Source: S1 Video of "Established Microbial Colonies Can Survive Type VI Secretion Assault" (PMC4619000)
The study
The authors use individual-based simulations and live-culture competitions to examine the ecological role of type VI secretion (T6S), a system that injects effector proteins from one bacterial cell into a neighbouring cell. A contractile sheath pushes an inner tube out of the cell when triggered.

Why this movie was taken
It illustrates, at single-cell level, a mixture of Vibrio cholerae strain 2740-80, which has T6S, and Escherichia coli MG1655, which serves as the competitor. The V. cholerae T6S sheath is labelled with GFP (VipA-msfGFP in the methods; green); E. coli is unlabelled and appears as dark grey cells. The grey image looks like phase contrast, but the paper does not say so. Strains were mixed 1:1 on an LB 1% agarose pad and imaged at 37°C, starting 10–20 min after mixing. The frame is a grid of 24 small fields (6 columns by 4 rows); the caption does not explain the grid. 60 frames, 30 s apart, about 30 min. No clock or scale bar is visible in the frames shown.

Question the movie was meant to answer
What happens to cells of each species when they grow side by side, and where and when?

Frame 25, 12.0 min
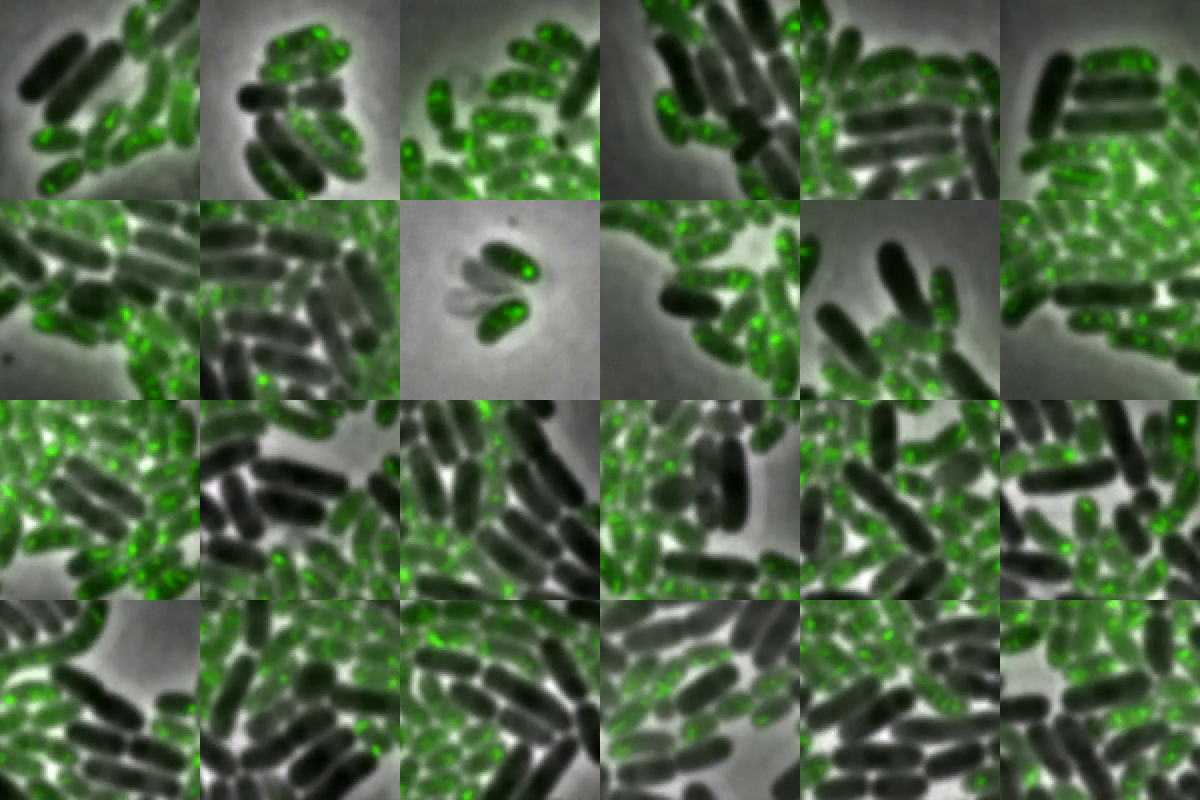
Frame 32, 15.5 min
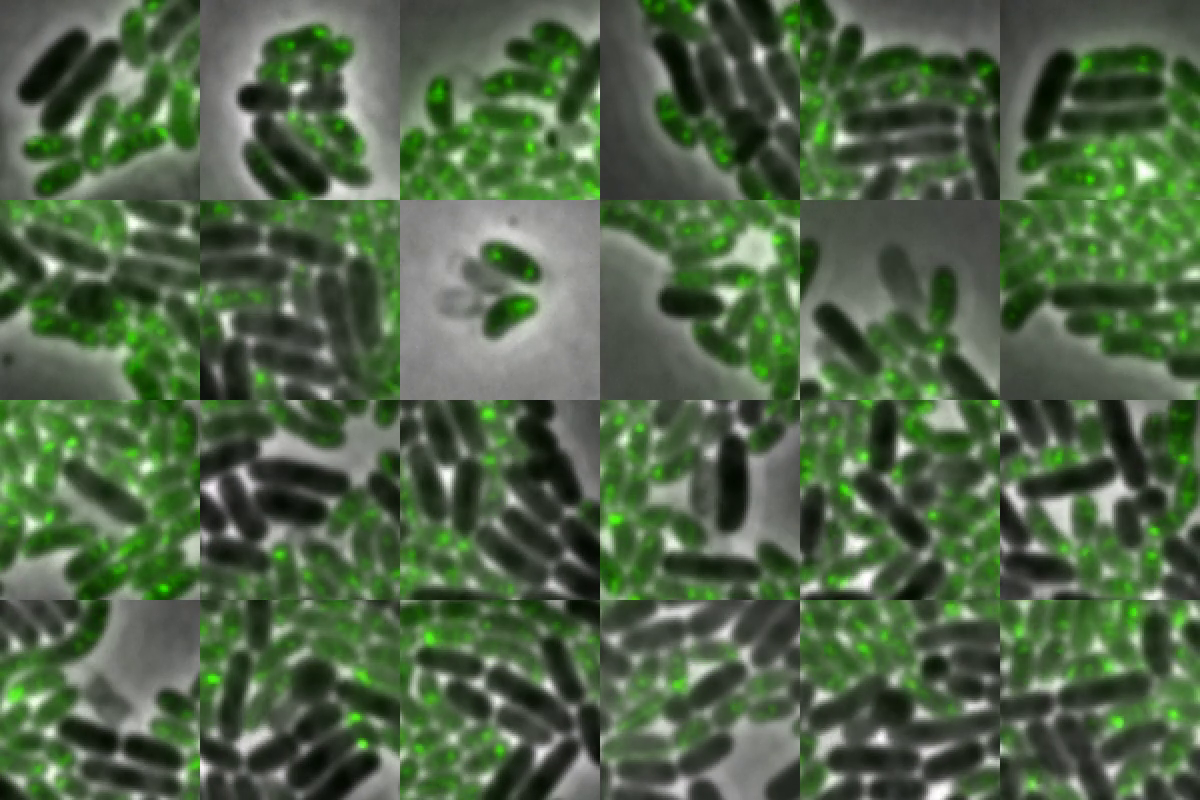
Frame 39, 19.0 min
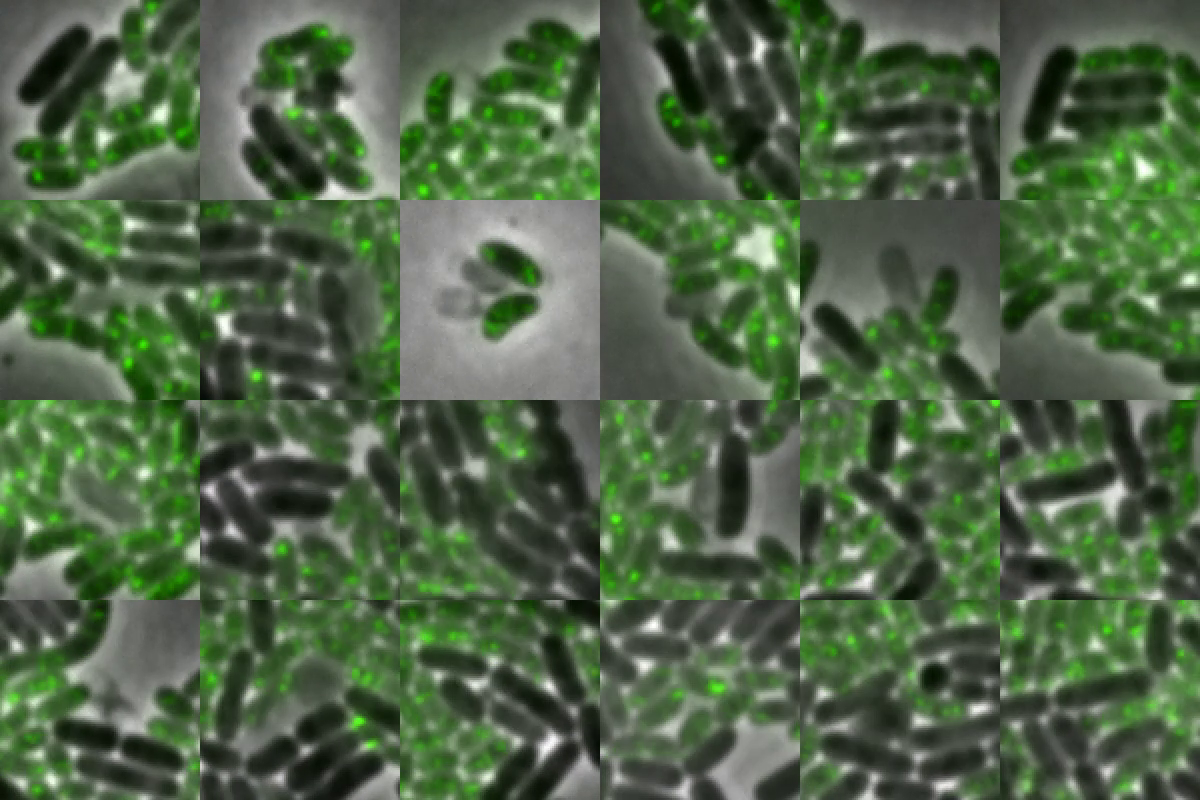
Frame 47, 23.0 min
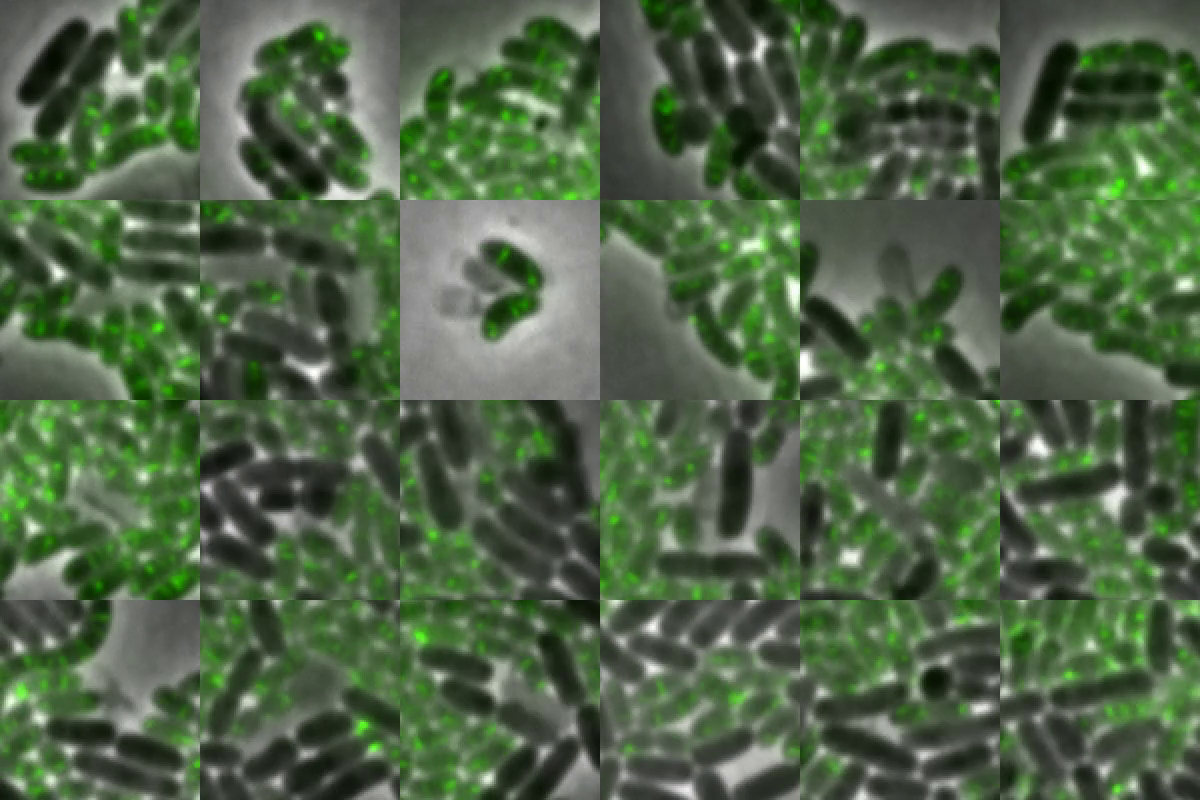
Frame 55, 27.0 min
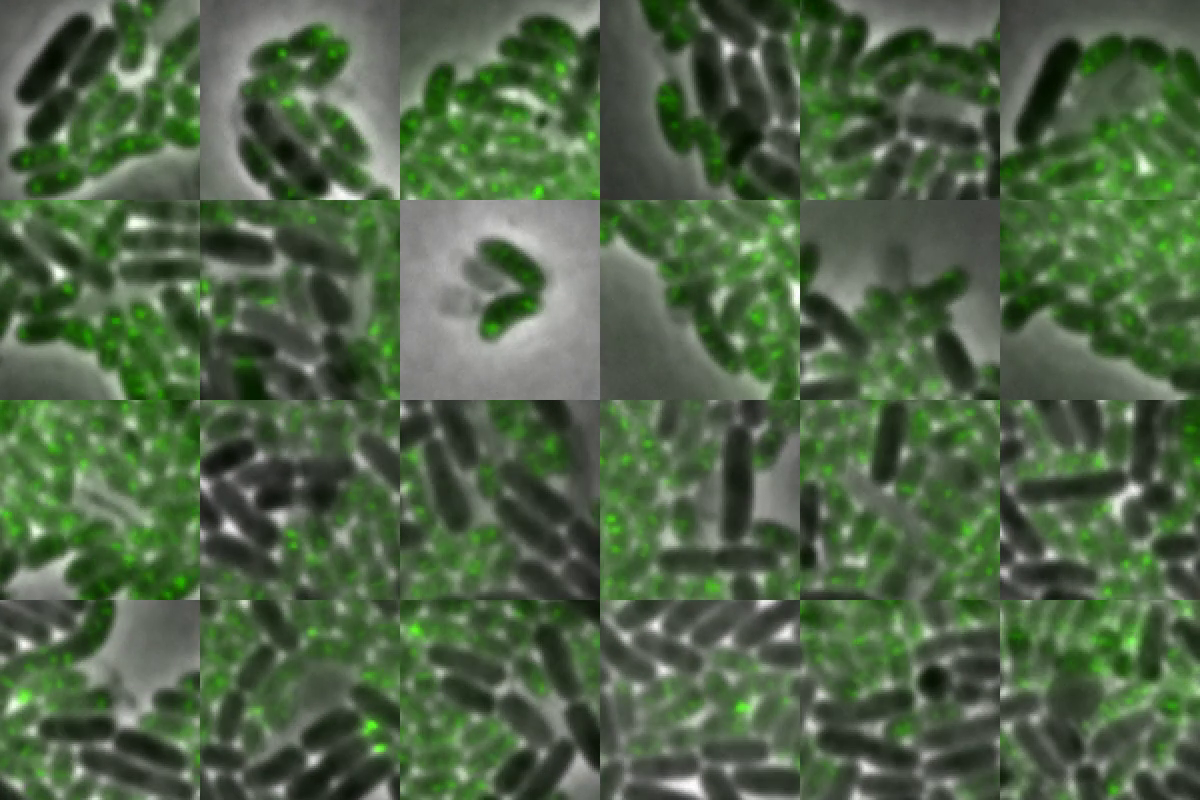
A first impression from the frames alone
The near-spherical polar body may be growing, not just filling from its rod. In the frames, a small swelling at about 10 min enlarges until about 22 min to slightly wider than a normal rod, becomes the darkest object in the field and holds until 28.5 min. The rods of the adjacent stack still look dense, so I cannot see a donor rod emptying in proportion. The notes proposed transfer from the rod behind it. Inference: it could instead be an osmotically stable, metabolically active wall-deficient body, like a spheroplast or L-form, that makes its own cytoplasm while packed sisters support it. Wall-less E. coli are known to survive when osmotically protected, but growth of one here would be notable because no added osmoprotectant is mentioned.

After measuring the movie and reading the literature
Round body swells as its rod shrinks
In a field shared with attacking Vibrio, one E. coli pushes a round bleb out of its pole that swells over about 20 minutes while its own rod loses about two thirds or more of its volume, so at least about half of the swelling can be explained by transfer from the rod, and the rest is undecided.

The question was whether one long-lived round body, in row 4 field 5, grows by itself or is filled by its rod. The decisive tests cannot be run here: there is no cytoplasmic marker, synthesis block or T6S-minus control. I looked closely at 7 of 24 fields, so I claim no frequency.

The body is real. A finger appears at one pole at 8-9 min and rounds up by 10 min. Its fitted radius doubles from 7.9 to 16 px by 21.5 min, then is nearly level until 28.5 min. It ends wider than any rod. Every field is regreyed to a constant mean, so I relied on edges.

The reader's key doubt, that no rod empties, does not hold. The donor is the left half of a dividing pair. It shortens from about 50 to 23 px and loses about 73% of its fitted volume, or 64% if its narrowing is discounted because an intact reference rod narrows equally. Two intact rods lengthen by 17-32%. At the end the stub gives way to a bright gap in the same 30 s that the body turns diffuse. I infer that they were still one compartment.

Transfer does not close the budget. Donor loss is 54-62% of the sphere's gain, with an interval reaching down to 45%, and rod plus sphere ends about 1.5 times the starting rod. Relative darkness shows an excess too. Swelling is the ordinary reason, but growth at a neighbour-like rate, or a body that is not a true sphere, would look alike. So growth as the main cause is unsupported, and a part share is undecided.

The pattern repeats in 2 of 2 slow bodies measured. In row 3 field 6 the sphere enlarges for about 21 min while its donor loses about 40%, though the donor re-lengthens slightly at the end. In 1 of 1 fast body measured, the new sphere nearly matches the lost rod. S4 holds two round dark bodies and one irregular one that enlarge for about 16 min; their donors were not measurable.

The paper reports lysis; in the passages and the two figures that show this experiment I found no description of this stage. Bulging, swelling and lysis is known for beta-lactam-treated MG1655, and T6S-struck cells bleb or round up under two other attackers. What remains is duration: about 20 min, against a mean near 3 min for antibiotic bulges without osmotic shock.

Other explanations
1. Wall-deficient body growing mainly by its own synthesis (L-form-like): about 5%. For: total volume nominally 1.45-1.54 times the start and summed darkness relative to rod B from 0.81 to 1.06-1.16, peaking at 1.23-1.37 at f44. Against: donor length halves; radius is nearly level after f44; it fails by f59; no division seen.
2. Transfer plus a real share of continued growth (roughly up to half of the gain): about 16%. For: the excess at f58 survives the edge-error test, and area gain (+22%) lies within intact rods' lengthening (17-32%). Against: water uptake or sphere-shape error predict the same; darkness is not linear in mass and the field is regreyed. Not separable here.
3. Display or focus artefact: about 1%. Regreying cannot double an edge-based radius while one rod retracts.
4. Rod tipping upright and seen end-on: about 2%. Against: finger and pinch stage, diameter above any rod width, stub and body change together.
5. Minicell or asymmetric division: about 1%. Against: about ten-fold fitted volume rise from f21 to f58 while the rod shortens.

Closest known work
Nearest, PMC8372035 (opened, passages): cephalexin-treated E. coli MG1655 bulge in seconds, swell for minutes and lyse; mean about 3 min without osmotic shock, tens of minutes with it; detached bulges stay stable without further growth. Same: strain, pad, form. Differs: antibiotic; here slower.
PMC7274471 (opened, passages): E. coli attacked by A. baylyi with Tae1 bleb into membrane-intact spheroplasts with osmoprotectant, lyse rapidly without. Differs: attacker; here about 20 min on LB agarose.
PMC6899460 (opened, passages): P. aeruginosa VgrG2b makes intoxicated cells bleb at midcell, round and lyse. Differs: effector, site.
PMC9927483 (abstract only): V. cholerae VgrG3 variant degrading peptidoglycan.
PMC7991099 (abstract only): E. coli L-forms grow in hypertonic medium with penicillin G.
Left as new: only the slow course (about 20 min, 2 measured bodies) in a V. cholerae mixture without stated osmoprotectant, with donor shrinkage measured.

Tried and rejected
Absolute phase density as mass: rejected because every field is regreyed. The relative-darkness budget shows an excess against full transfer; kept as adverse but weak evidence. The first rod fit at f17-20 ran into the sister cell (about 80 px) and was replaced after a check. Donor paling as proof of emptying: rejected, since reference rod B greys as much. Reference volumes as a growth control: too noisy (A 37,600-50,700 px3); lengths used. Blob search in S4 gave mostly ordinary rods and green-region noise; the f58 hits were seen once but not followed in time. Sphere fits at f20 and f59-60 and the diffuse-edged f32-33 fits in row 4 field 2 were not used. Close inspection covered 7 of 24 fields, so no frequency is claimed.

